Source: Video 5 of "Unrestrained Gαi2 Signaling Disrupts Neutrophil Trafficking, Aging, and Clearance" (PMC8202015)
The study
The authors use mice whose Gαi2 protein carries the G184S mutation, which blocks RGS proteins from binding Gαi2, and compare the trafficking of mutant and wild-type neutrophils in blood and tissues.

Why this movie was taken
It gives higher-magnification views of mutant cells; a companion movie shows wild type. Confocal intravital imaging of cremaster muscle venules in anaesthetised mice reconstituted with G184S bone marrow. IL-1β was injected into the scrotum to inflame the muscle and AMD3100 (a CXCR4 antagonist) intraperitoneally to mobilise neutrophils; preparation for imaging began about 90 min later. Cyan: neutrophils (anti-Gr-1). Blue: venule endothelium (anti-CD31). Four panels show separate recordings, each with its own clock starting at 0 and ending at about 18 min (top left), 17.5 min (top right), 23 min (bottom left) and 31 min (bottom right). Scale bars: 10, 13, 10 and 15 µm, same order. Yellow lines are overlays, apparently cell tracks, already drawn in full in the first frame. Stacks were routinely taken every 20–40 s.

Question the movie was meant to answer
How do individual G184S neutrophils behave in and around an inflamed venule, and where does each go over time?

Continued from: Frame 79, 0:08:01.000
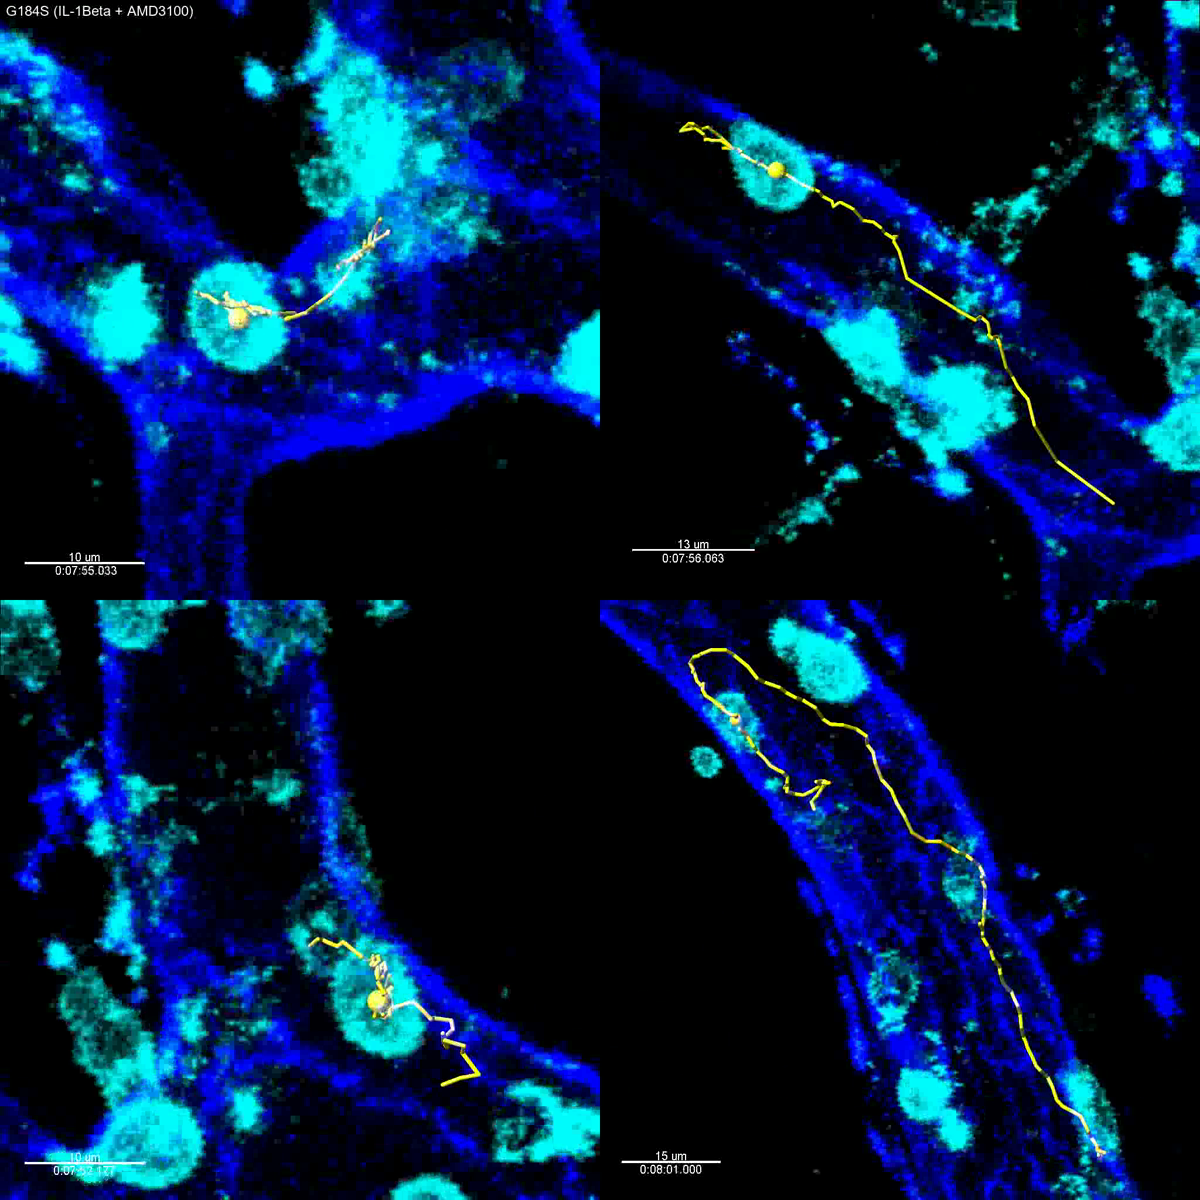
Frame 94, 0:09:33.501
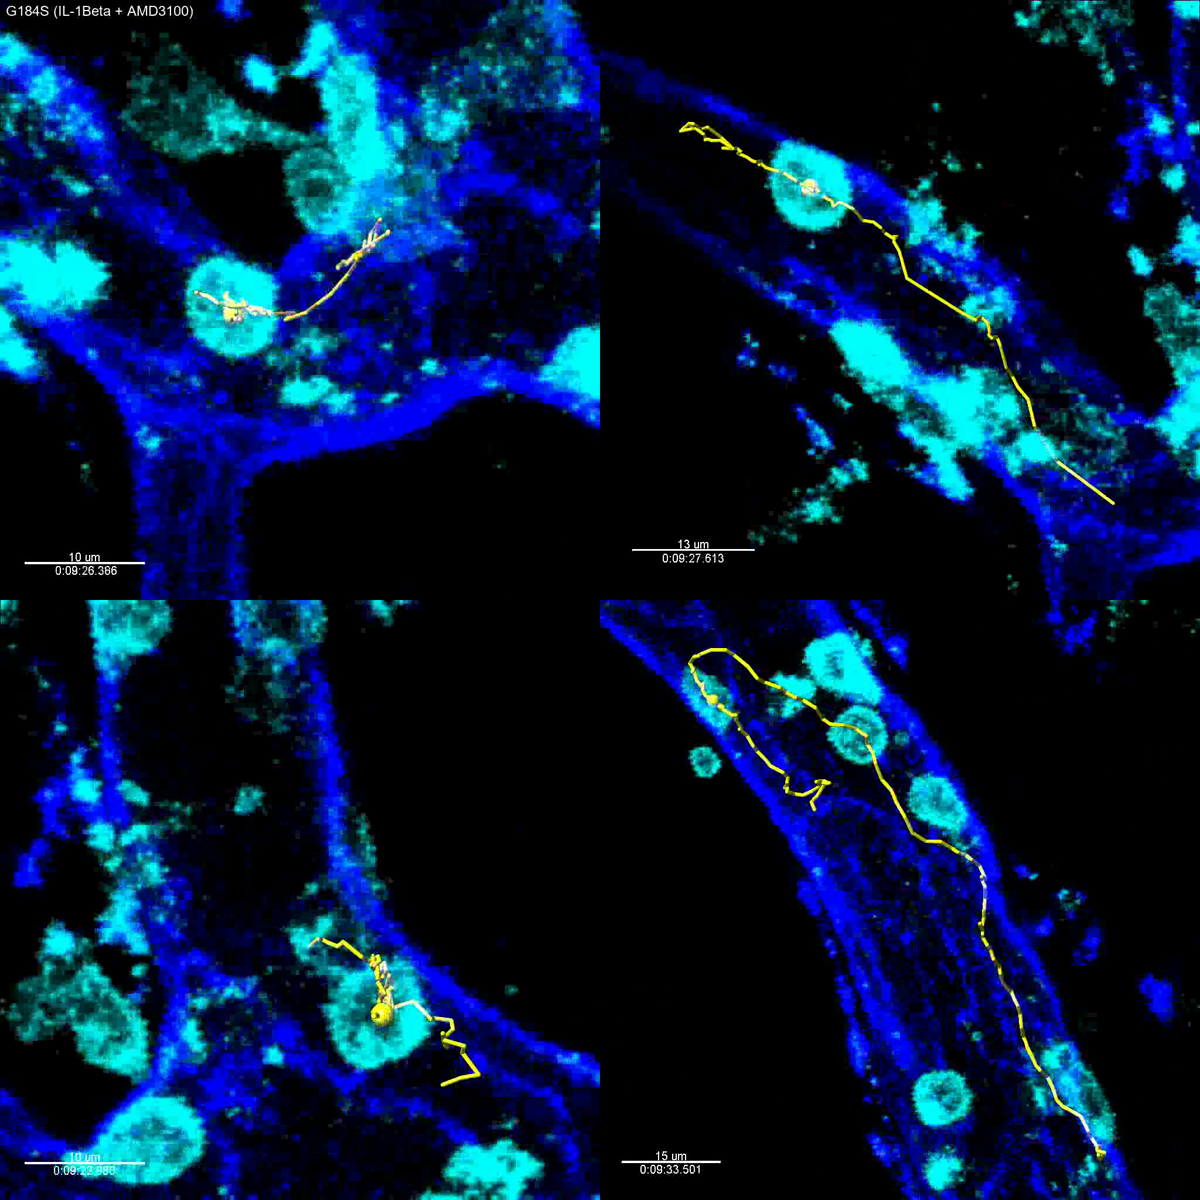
At the branch point, a dim mutant neutrophil moves out of the crowd at the vessel edge into the CD31-free tissue between the two branches. It covers roughly 12 µm in about a minute and stays joined to the crowd by a narrow extension, probably a trailing uropod still attached. This is the strongest sign of emigration so far, although the crowd may overlie the wall, so the crossing itself is not resolved. Inside, an irregular body slides past the nearly stationary tracked cell, touches it, then separates.

In the lower-right venule, the bright body by the wall resolves into several cells. Two advance along the endothelium, round up and slow to about 5–10 µm/min, suggesting braking by renewed adhesion. The tracked cell still crawls the opposite way at about 3 µm/min, now hugging the wall.

In the upper-right venule, the compacted cell spreads again and its Gr-1 signal reaches the CD31 edge. That fits shape cycling, and exit remains unproven. The tracked cell there creeps about 4 µm.

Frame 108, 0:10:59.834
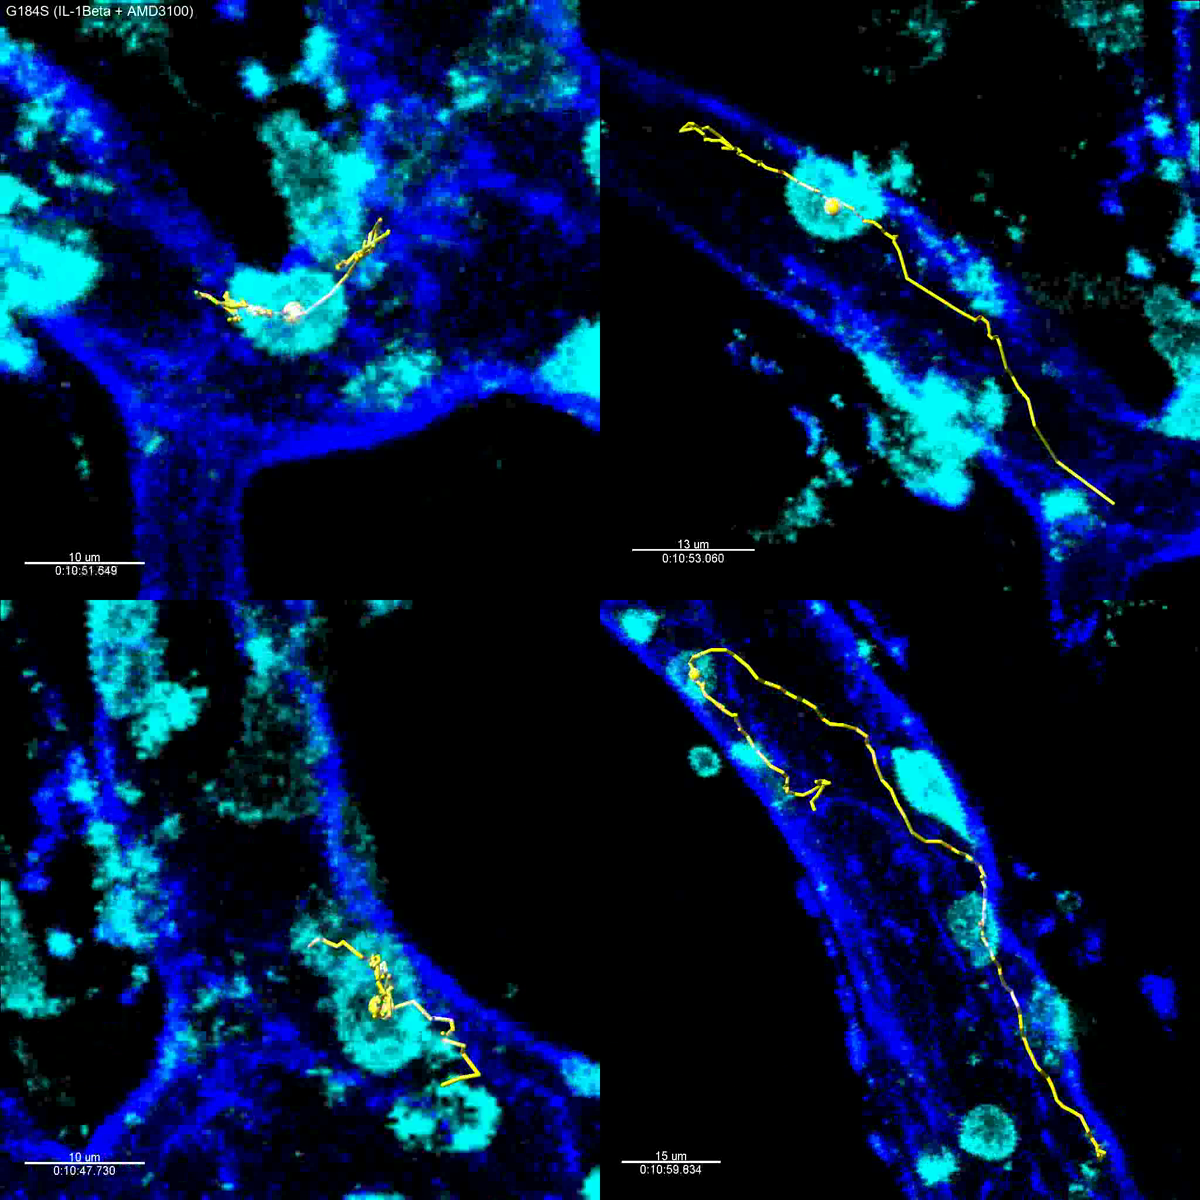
The dim mutant neutrophil in the branch-point tissue now completes its departure, making emigration there convincing. It crosses the gap at roughly 10 µm/min, and its rear draws out into a thin tether about 9 µm long that stays joined to the crowd until about 10:30. Its wall end then comes free and the strand follows the cell out of the field, as expected of a uropod releasing late. A second body from the crowd now extends into the same gap, so several cells may share one exit site.

The tracked cell there ends a long pause: after barely moving for about a minute, it crawls some 4–5 µm toward the crowd, mostly within the last 20–30 s. Its arrest was therefore reversible, as in the lower-right venule.

In the upper-right venule, the spread cells withdraw from the lumen, and their merged Gr-1 signal now straddles the CD31 edge, with much of it outside. This reopens the case for exit, although overlap in depth, or with a Gr-1-positive body that has lain outside this wall from the start, could mimic it.

In the lower-right venule, a bright cell stretches into a spindle and glides about 21–23 µm along the wall, while the tracked cell crawls the opposite way at about 3–4 µm/min. Ring-shaped outlines flash mid-lumen, probably rolling cells caught at successive depths; the "pair" at 7:30 may have been one such cell. At lower left, the tracked cell stays adherent.

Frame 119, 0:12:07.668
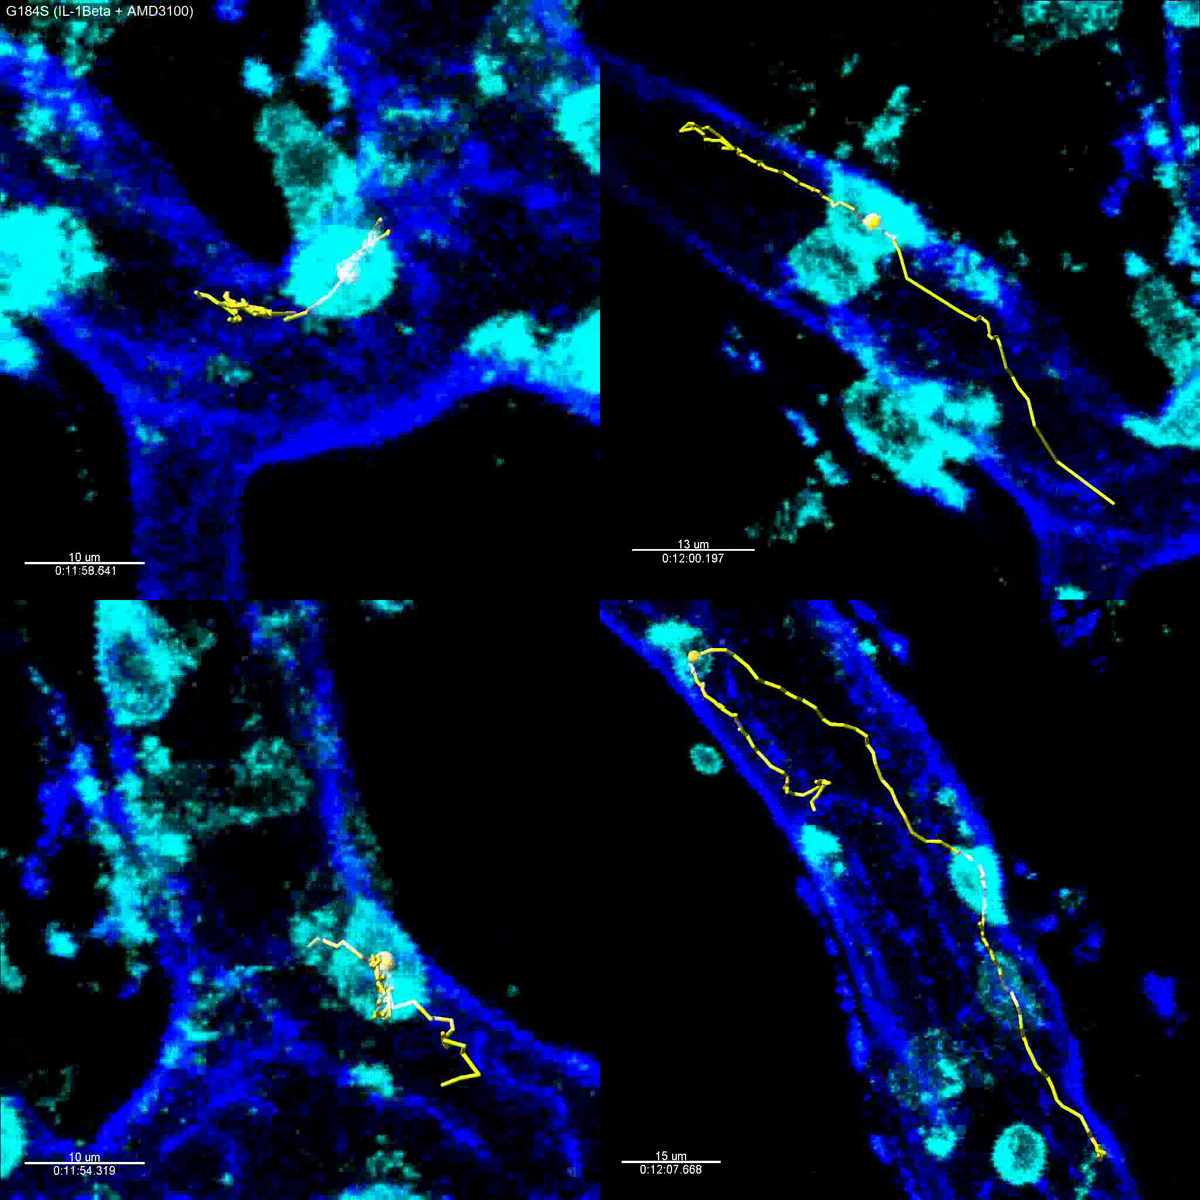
Contact between mutant neutrophils now accompanies changes of shape and speed. In the upper-right venule, the tracked cell stays rounded until about 11:25. A neighbour then appears against its luminal side, and the tracked cell flattens along the endothelium and shifts about 5 µm. The newcomer may have been captured partly on the adherent cell, though flow could have brought it there by chance. On the opposite wall, the merged cells still straddle the CD31 edge without moving away, so exit remains unresolved.

At the branch point, the tracked cell pauses, then crawls some 5–6 µm around the corner into contact with the crowd, without entering the tissue gap. At lower left, the tracked cell climbs about 4 µm along the wall, consistent with local patrolling, while a dim Gr-1-positive cell shortens and reaches across the lumen to the opposite endothelium.

In the lower-right venule, the spindle-shaped cell slides about 16 µm, shortening and slowing late, probably through renewed adhesion. The tracked cell advances only about 3 µm, stalling at the start of its U-turn beside another adherent cell.

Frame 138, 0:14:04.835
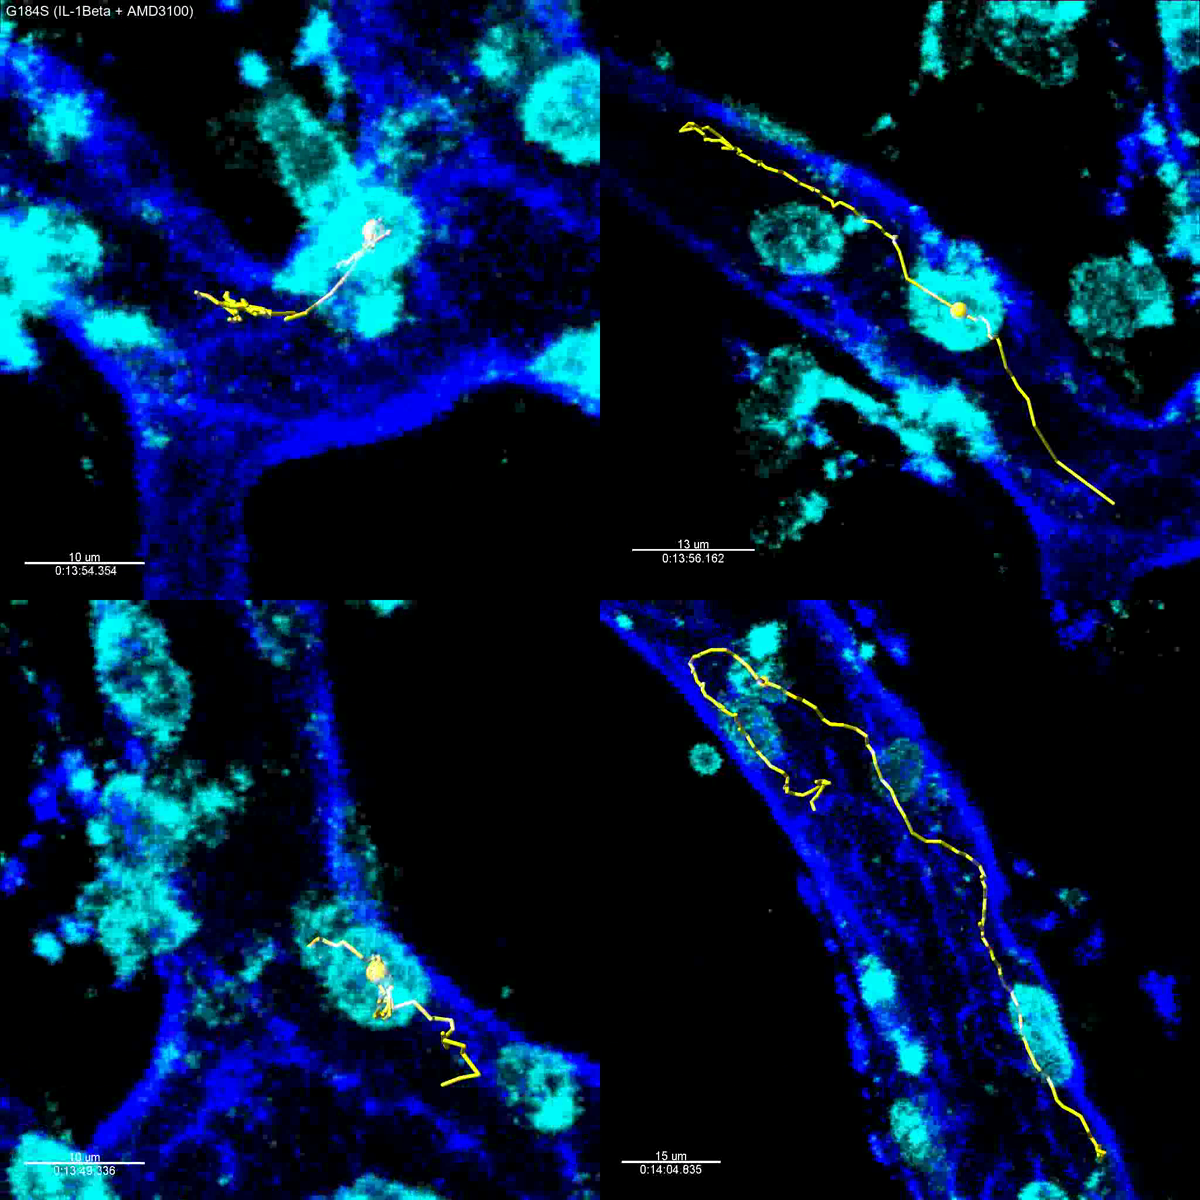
Emigration in the upper-right venule now looks much more likely. From about 12:36 the merged Gr-1 signal pulls apart: a dim body settles in tissue beyond the CD31 boundary, joined by a thin neck to a bright mass still at the wall. This resembles a mutant neutrophil hauling out a slowly retracting uropod, although the neck could instead link two cells, and the crossing point is unresolved in depth.

On the opposite wall, the tracked cell rounds up, separates from its neighbour, drifts only about 4 µm, then jumps about 9 µm in the last 18 s. That suggests adhesion release, brief sliding or rolling, and recapture.

In the lower-right venule, the tracked cell completes its U-turn. Two other cells, after nearly pausing, glide 20–25 µm along opposite walls from about 12:45. Stronger flow could have moved both, so cell-by-cell adhesion may not explain every change of speed.

At the branch point, the tracked cell moves about 4 µm deeper into the crowd; the lower-left one barely moves, while a newcomer settles nearby.

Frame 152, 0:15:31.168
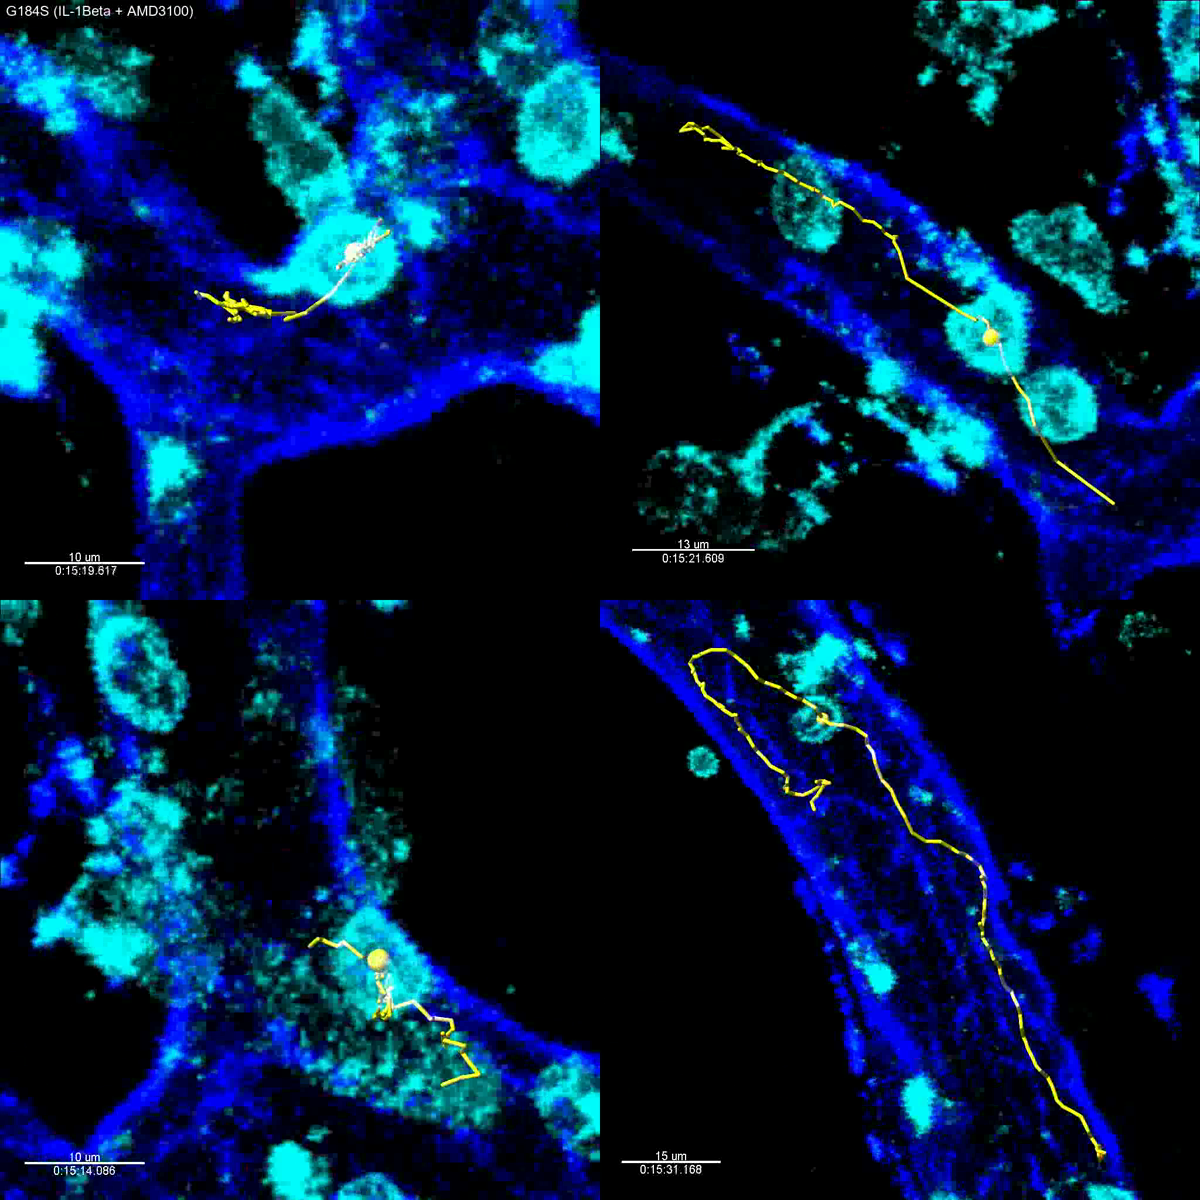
Emigration beside the upper-right venule now looks convincing. The dim mutant neutrophil in the tissue travels about 13 µm farther from the wall in 85 s, and its neck draws out into a long, thin tether that becomes beaded and broken near the endothelium. One cell stretching a uropod that releases late explains this better than two linked cells, so its front migrates well while rear detachment lags. Without the wild-type movie, that lag cannot be blamed on G184S, and the bright mass at the wall may be other cells.

Inside, a cell overlaps the tracked one at about 14:39, with outlines on both sides, then arrests just downstream and holds for at least 30 s. It probably rolled past and was captured with the adherent cell's help.

In the lower-right venule, the tracked cell, past its U-turn, now crawls about 7 µm/min in the same direction as its neighbours. At the branch point, a newcomer moves about 7 µm down the lower branch. At lower left, the tracked cell stays put as broad, dim Gr-1 signal appears beside it, either a flattened cell or cells smeared by motion.

